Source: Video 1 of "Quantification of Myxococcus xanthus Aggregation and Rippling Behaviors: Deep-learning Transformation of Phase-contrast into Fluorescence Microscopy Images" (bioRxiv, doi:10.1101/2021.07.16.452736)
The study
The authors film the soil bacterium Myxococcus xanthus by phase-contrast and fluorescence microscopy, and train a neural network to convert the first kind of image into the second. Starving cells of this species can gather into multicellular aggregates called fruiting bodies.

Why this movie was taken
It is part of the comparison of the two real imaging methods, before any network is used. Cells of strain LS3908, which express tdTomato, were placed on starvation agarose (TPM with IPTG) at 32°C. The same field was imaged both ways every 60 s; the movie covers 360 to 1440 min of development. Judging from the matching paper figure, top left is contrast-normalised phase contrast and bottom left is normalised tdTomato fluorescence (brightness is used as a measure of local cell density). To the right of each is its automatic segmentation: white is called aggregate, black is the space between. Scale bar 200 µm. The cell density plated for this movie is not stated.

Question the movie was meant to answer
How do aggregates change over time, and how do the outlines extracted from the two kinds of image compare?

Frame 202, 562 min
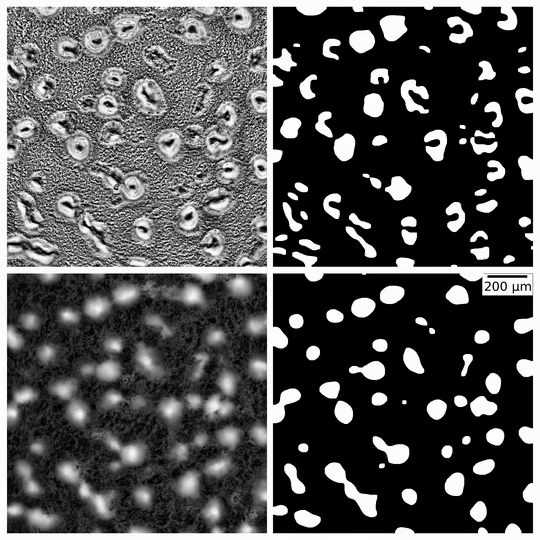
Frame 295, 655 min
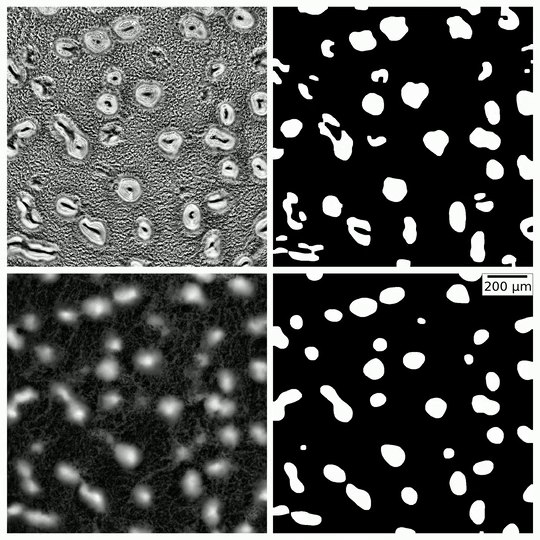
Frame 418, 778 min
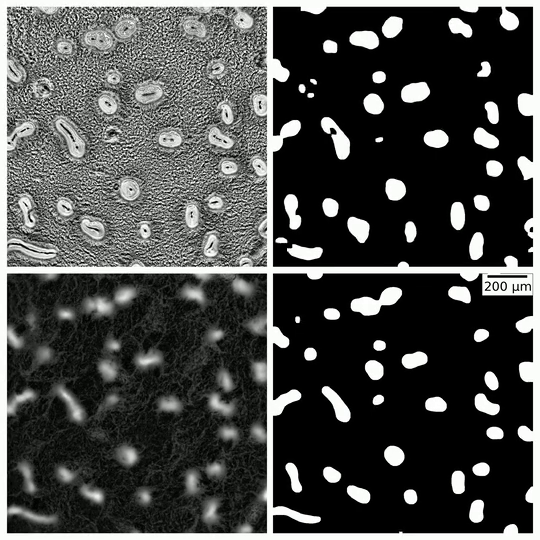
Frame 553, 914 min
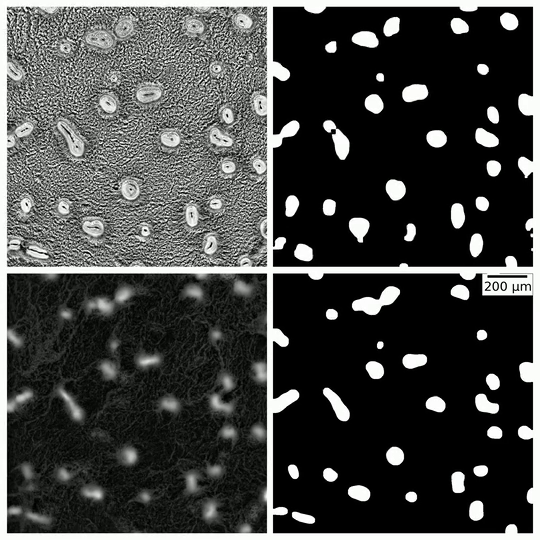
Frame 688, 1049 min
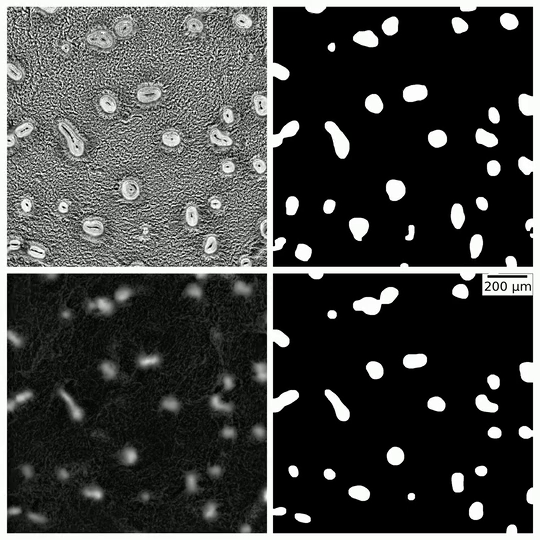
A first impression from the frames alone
A fused ridge splits near its original seam after hours of apparent unity. Seen: two mounds knit together from about 650 min, the tdTomato dip between them fills until about 820 min, then deepens, and two mounds result at about 900 min close to the original junction. The phase outline also breaks or shrinks. Inference: the halves may never have mixed, keeping separate cores or matrix, so the seam remained weakest as the mounds contracted. Alternatively, a long body may become unstable at its middle, which happens to lie near the seam. The dumbbell joined earlier and did not split.

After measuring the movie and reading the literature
Joined bacterial mounds part at their first junction
In one film of starving bacteria, two of four joined pairs of mounds that still showed a faint dip where they had met came apart there hours later, while none of five joints that had filled in reopened; the cause was not tested.

When Myxococcus xanthus starves, its cells gather into mounds; neighbours often fuse and some later disperse. Does the lower-left ridge separate where its two mounds first met, and do its halves stay unmixed?

The mechanism cannot be settled here: no cells are labelled, matrix is not imaged, and brightness is rescaled and locally equalised in every frame.

The event itself is real. The tdTomato dip between the halves rises to about 0.8 of the weaker lobe by 790 min, drops below 0.5 by 883 min and stays open. Phase contrast shows one continuous rim at frames 331-481 and a break at about 501-521. The later gap is within one pixel, about 5 µm, of the first in both channels, without drift. Unity was incomplete, however. The junction stopped brightening at about 720 min, and the final rise in the ratio came from dimming of a lobe. A waist shows even in the paper's unequalised image.

Counting other bodies gives context. Of nine clearly joined bodies, four kept a dip and two of these split: this ridge and the one above it, whose lower lobe then vanished. Five lost the dip, one of them inside the same ridge, and none split. This contrast is suggestive but not significant (P = 0.17), and was framed after the fact. Two dipped joints lasted to the end. A group cut by the top edge, left out, may include a joint that filled to 0.92 and then reopened slightly to 0.80.

I favour incomplete joining followed by thinning of a less dense junction during coarsening. The free end retreats, and the ridge narrows before the split. Several results do not help: the ridge did not lose share of the field's signal beforehand, the junction was no narrower than the lobes just before parting, and the dipped joint with the lower ratio was stable. Unmixed halves remain possible. Break-up at the middle is not excluded, since the field edge hides the ridge's length and in the second ridge seam and middle coincide.

The second movie gives no verified repeat; two edge-cut candidates look like a dim body fading beside a bright one.

The source paper does not report the event. Its Figs 1, 3, S1 and S9 show the ridge as one body at single times. Fusion and size-dependent dispersal are known; the nearest paper opened, PMC10654071, treats dispersal of whole aggregates. What is left is parting at the original junction in two bodies of one film. Key older papers could not be read.

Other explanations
1. Halves that never mixed, with separate cores or matrix (about 20%). For: lower-left split within 1 px of the first junction. Against: 0 of 5 filled seams reopened, so past fusion alone does not make a seam; but filling may itself mean mixing, so this does not exclude it. Untested: no labels. 2. Break-up of a long body near its middle (about 12%). At about 865 min the visible span is 0-46 px, middle 23 against a gap at 17; if the left end lies 8 px outside the field the middle is 19, so mismatch is 2-6 px. In the second ridge the middle (about 25) and seam (26-29) cannot be told apart. The long ridge did not break. Not decisive. 3. Display or segmentation artefact (under 3%): both channels part at one place and the gap lasts 9 h; exact ratios and times do depend on processing. 4. Overlapping blur without joining (about 5%): continuous phase rim and central line are against it; the fluorescence dip that never closed is for it.

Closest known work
Nearest: PMC10654071 (passages opened), Murphy et al. 2023, overlapping authors and strain LS3908. Same: after aggregation some mounds disperse, from about 10-15 h, smaller ones more often; about half are commonly lost. This covers the loss of the small lobe in the second ridge. Differs: treats whole aggregates; the passages found do not describe joined mounds parting. PMC3531287 (passages opened), 2012: describes repeated fusion of adjacent small aggregates; no later separation in the passages found. PMC12368150 (passages opened), 2025: streams; no relevant match. PMC8468851 (abstract only): published version of the source. PMC344202 (Kaiser and Welch 2004) could not be opened, nor were the fate papers cited as refs 38-39 by Murphy et al. found. Left as new: the location of the parting, at the original junction, in 2 bodies of one film.

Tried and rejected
Drift and repeated frames excluded. Preferential signal loss from the ridge before splitting: not found. Narrower junction just before splitting: not found. Midpoint test: inconclusive. In the second ridge the seam position is less exact: fluorescence 28.8±1.0 then 28.0±0.8, phase 27.0±1.3 then 30.0±3.5, with the dip at 25-26 between. Left out of the count of 9: the top pair (dip at most 0.36, never joined); (95,97), not joined on my line; (119,177) and (179,213), ambiguous profiles; and a group at the top edge near (220,8), where one dip rose to 0.68 and fell to 0.40 and another went from 0.92 at 721 min to about 0.80. That second dip is a possible counterexample to 'filled joints stay closed', but the group is cut by the field edge. The 5 filled joints are not fully independent: one body was later taken into the dumbbell. Profile lines were drawn by hand. A baseline check in a check was discarded (window touched the white border), and the second ridge's saddle value after 950 min is meaningless.

